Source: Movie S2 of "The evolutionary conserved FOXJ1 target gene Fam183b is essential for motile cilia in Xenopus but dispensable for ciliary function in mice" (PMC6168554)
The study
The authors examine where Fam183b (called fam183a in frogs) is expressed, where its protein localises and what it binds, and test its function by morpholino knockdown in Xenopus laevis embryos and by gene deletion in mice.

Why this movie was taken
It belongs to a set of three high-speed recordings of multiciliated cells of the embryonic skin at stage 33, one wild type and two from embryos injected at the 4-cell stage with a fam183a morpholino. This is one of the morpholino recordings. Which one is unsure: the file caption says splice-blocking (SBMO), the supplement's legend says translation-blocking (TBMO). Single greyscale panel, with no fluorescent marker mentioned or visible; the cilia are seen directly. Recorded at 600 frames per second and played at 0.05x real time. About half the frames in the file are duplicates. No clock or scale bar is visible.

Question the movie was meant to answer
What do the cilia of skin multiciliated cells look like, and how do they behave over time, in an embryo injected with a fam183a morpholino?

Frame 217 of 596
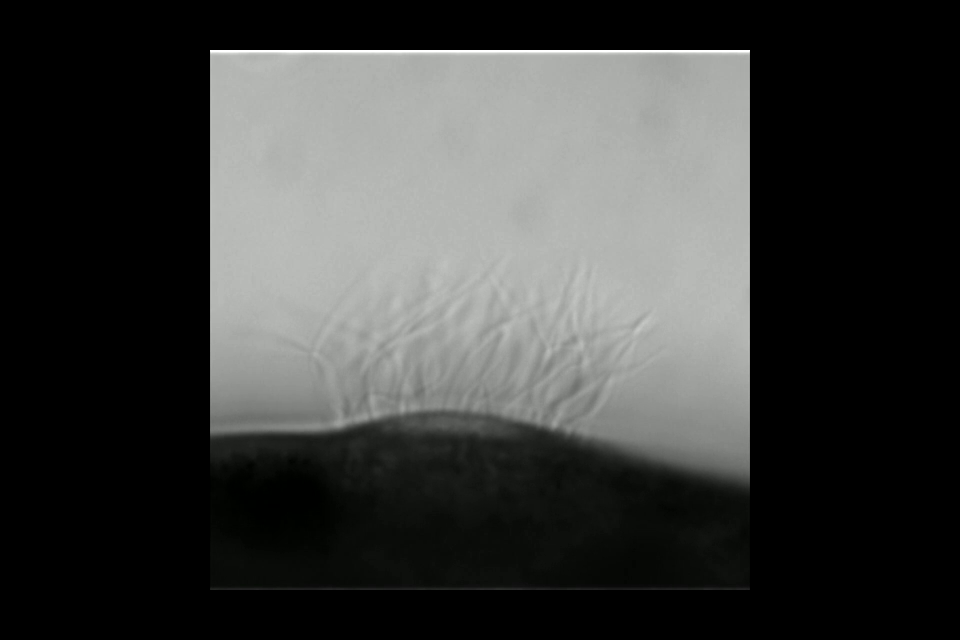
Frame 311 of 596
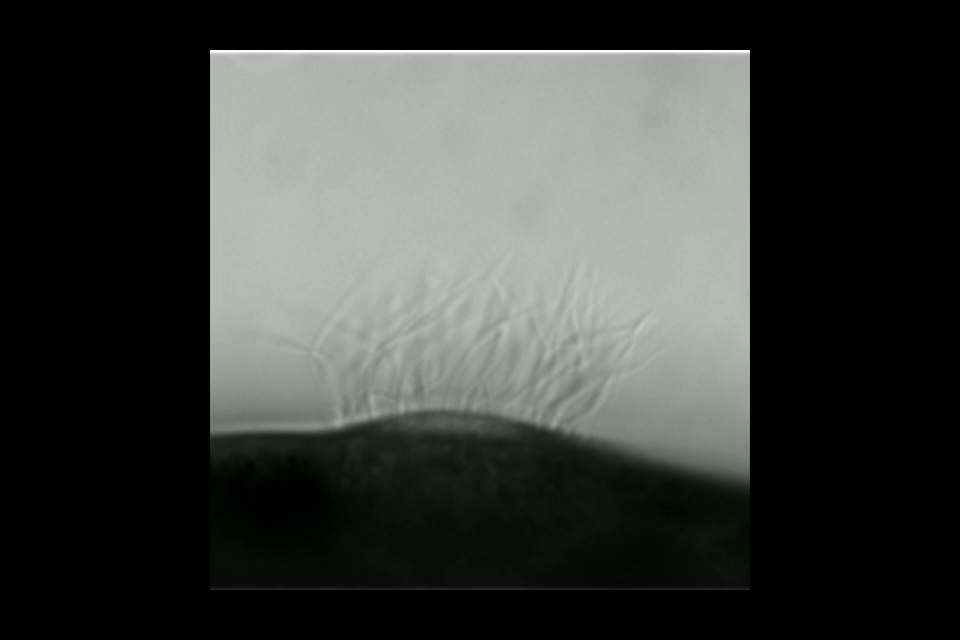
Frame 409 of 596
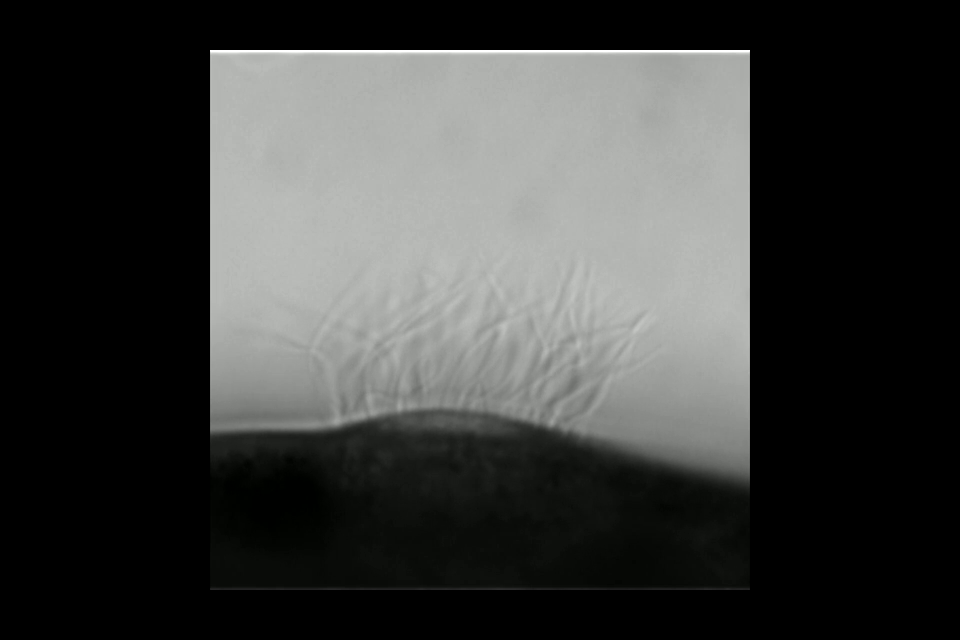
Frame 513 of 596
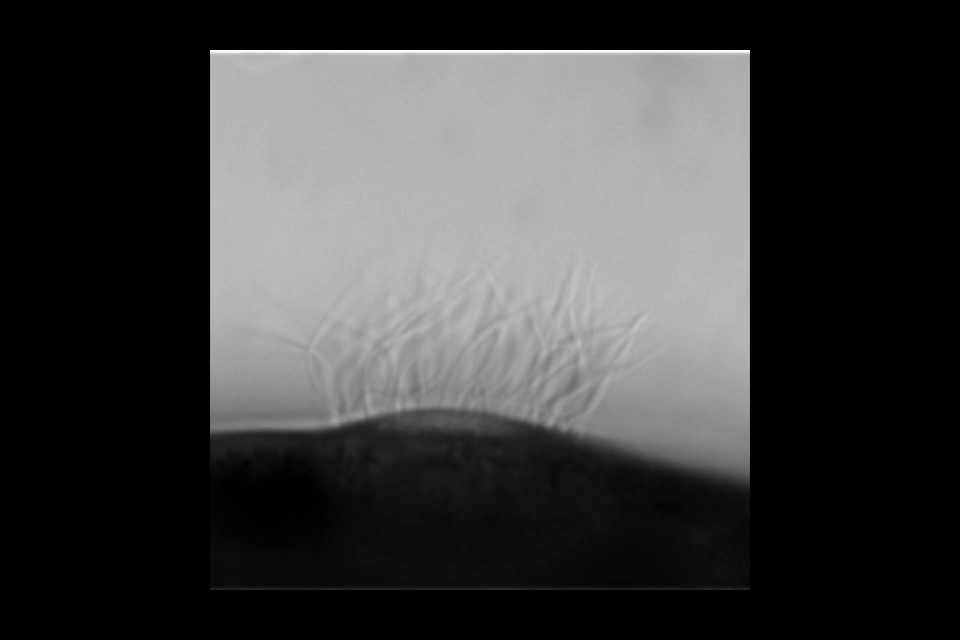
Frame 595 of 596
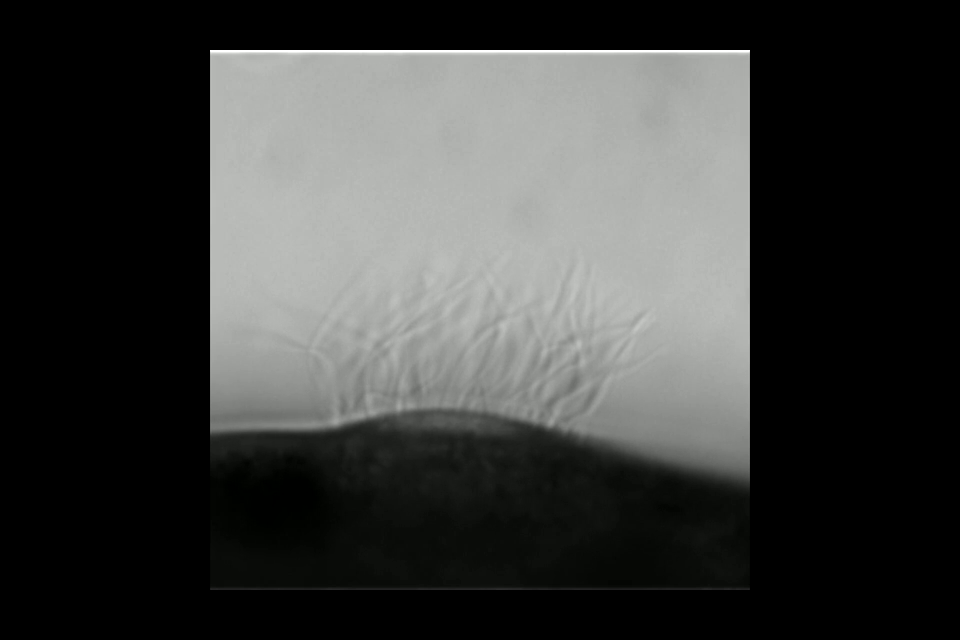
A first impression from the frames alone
A single complete out-and-back swing in an otherwise arrested tuft, with no second cycle. One axoneme sweeps about 30 to 40 degrees, rests against the bundle for about 10 ms and returns within about 60 ms, close to one normal beat period. The V beside it looks altered in frame 442 and is restored by about frame 459. Rhythmic beating needs dynein activity to switch repeatedly between opposite sides of the axoneme. A lone cycle could mean that the motors can bend the shaft but that initiation or self-sustained switching fails, which is a different defect from missing motors. The return to the old posture suggests an elastic or actively reset rest shape. A push by an unseen neighbour remains possible.

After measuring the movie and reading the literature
One stalled frog skin cilium swings once
In one ciliated cell of a frog embryo with fam183a knocked down, one cilium makes a single large swing and returns within about a twentieth of a second while its neighbours mostly tremble; what drove the swing is untested.

The swing is real, but it is one event in one cilium of one cell. A curved shaft near the inner edge of the right-hand bundle in Movie S2 leaves its resting place at about frame 420, lies against the bundle, and is back by about frame 457. Kymographs over the whole file show one V-shaped trace, and difference images show one shaft vacating a position and returning to it. A scan of frames 51-546 gives a score about twice anything else in this movie. The cell surface moves about half a pixel.

No test of the motors is possible from this recording, and the test of a base-to-tip bend came out mixed. A simulated rigid rod reproduces the outward arrival times nearly as well as a bend does, and departures from rest are not ordered from the base; an outer shaft even deviates slightly earlier, within a noisy trace. I withdraw my first claim that the base leads. On the return the shaft is clearly bent: the lower shaft leaves the far position at 441-443, the part at y 364-373 only at 447, where a rigid rod would give 438. That fits an active return, but also a recoil whose outer part is caught in the crossing.

The duration, about 60 ms, resembles one wild-type cycle of 56 ms, and no striking object is visible. I put an active cycle at about 60% and a neighbour's push or a release from tangling at about 33%.

Two corrections to the first reading remain. Neighbouring shafts are not still: they tremble by about a pixel at 45-90 Hz before and after, though a similar measure is not consistent between the two morphant movies and wild type, so I attach no meaning to it. And the lack of a second cycle says little in about one second. In the other morphant movie one cilium makes nine full strokes at irregular gaps of about 30 to 81 frames. The swing in S2 may be the sparse end of such beating.

That initiation or switching fails while motors are intact is therefore untested. Partial motor loss, uneven knockdown or obstruction would look alike. FAM183A has since been placed inside outer doublets of airway cilia, so an axonemal fault is plausible, no more. Paralysed Chlamydomonas mutants that can be made to beat show that idle cilia can keep working motors.

The source paper reports severely impaired motility and scores cells as normal, reduced or immotile; it does not mention the swing. It is an unreported detail of a reported phenotype. Counting isolated cycles in many cells over tens of seconds would settle its weight.

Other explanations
1. Push by an unseen neighbour, or snagging and release in the crowded bundle (about 33%). For: arm, upper neighbours and tip move with it; outward sweep is rigid-like; outer shaft and y 334-343 deviate from 413. Against: no pusher is visible; those early deviations may be tremor; on the return the low shaft moves before y 364-373.
2. Passive flow pulse or embryo movement (about 4%). Against: surface moves about 0.5 px and the movement is local to the right bundle.
3. Movie artefact (about 3%). Against: smooth local motion over about 40 frames.
4. The reader's stronger reading, motors intact but initiation or self-sustained switching failing: a subset of the active explanation, about 12%. Partial dynein loss, uneven knockdown, altered doublets or obstruction would look the same; no measurement here separates them.
5. One large cycle of the 60-73 Hz tremor (below 3%, counted within the rest). Against: the swing is about 4-5 times slower and far larger, and tremor amplitude is alike before and after (0.72 and 0.75 px; 0.68 and 0.74 px).

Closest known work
Nearest: PMC6168554 (opened), the same movie. Same: reduced or immotile skin cilia after fam183a knockdown. Left as new: one timed single swing in one cell, and tremor of neighbouring shafts.
PMC7005269 (passages opened): Chlamydomonas mutants without central pair or spokes beat under pressure; authors propose an equilibrium of beating and non-beating states. Differs: other genes, induced sustained beating.
PMC3562218 (passages opened): human ciliary dyskinesia with virtually immotile, stiff and flickering patterns; no lone cycle in the passages read.
PMC7147805 (passages opened): Rsph4a mutant mice with irregular, rotating or small-amplitude motion.
PMC8233316 (passages opened): Cfap161 loss in Xenopus, skin cilia about 22 Hz in both groups; no defect.
PMC10973386 (passages opened): FAM183A (CFAP144) reported in the lumen of outer doublets of airway cilia; no motility data in the passages read.
PMC11208920 (opened): passages returned contained nothing useful.
PMC6249098 (search abstract only): switching model of bending.
Reports of isolated cycles outside open papers or in unread parts are not excluded.

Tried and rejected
Base-first onset: claimed in my first version, withdrawn after a rigid-rod simulation reproduced the outward order and a departure test gave no base-to-tip order. The return times above y 364, and the 8-frame base-to-arm lag from a check, are no longer used as evidence of a travelling bend, because the simulation shows upper bands do not discriminate. The simulated rod is straight while the real shaft is hooked, which limits the test.
Automatic ridge tracking locked onto static neighbours; a monotone version scored below null windows. Neither is used, apart from the plateau at y 393-396. Frame differences do not reveal the event. Automatic pass detection in S3 missed a pass near 216 and added one near 88; intervals are read from the kymograph.
Tremor as a distinctive morphant feature is not supported: the share of pixels with more 45-90 Hz than 8-35 Hz power is 37.5% in S2, 17.1% in wild type (where harmonics of the beat contribute) and 1.2% in S3. Narrow lines near 155, 206 and 258 Hz are treated as recording or compression artefacts.

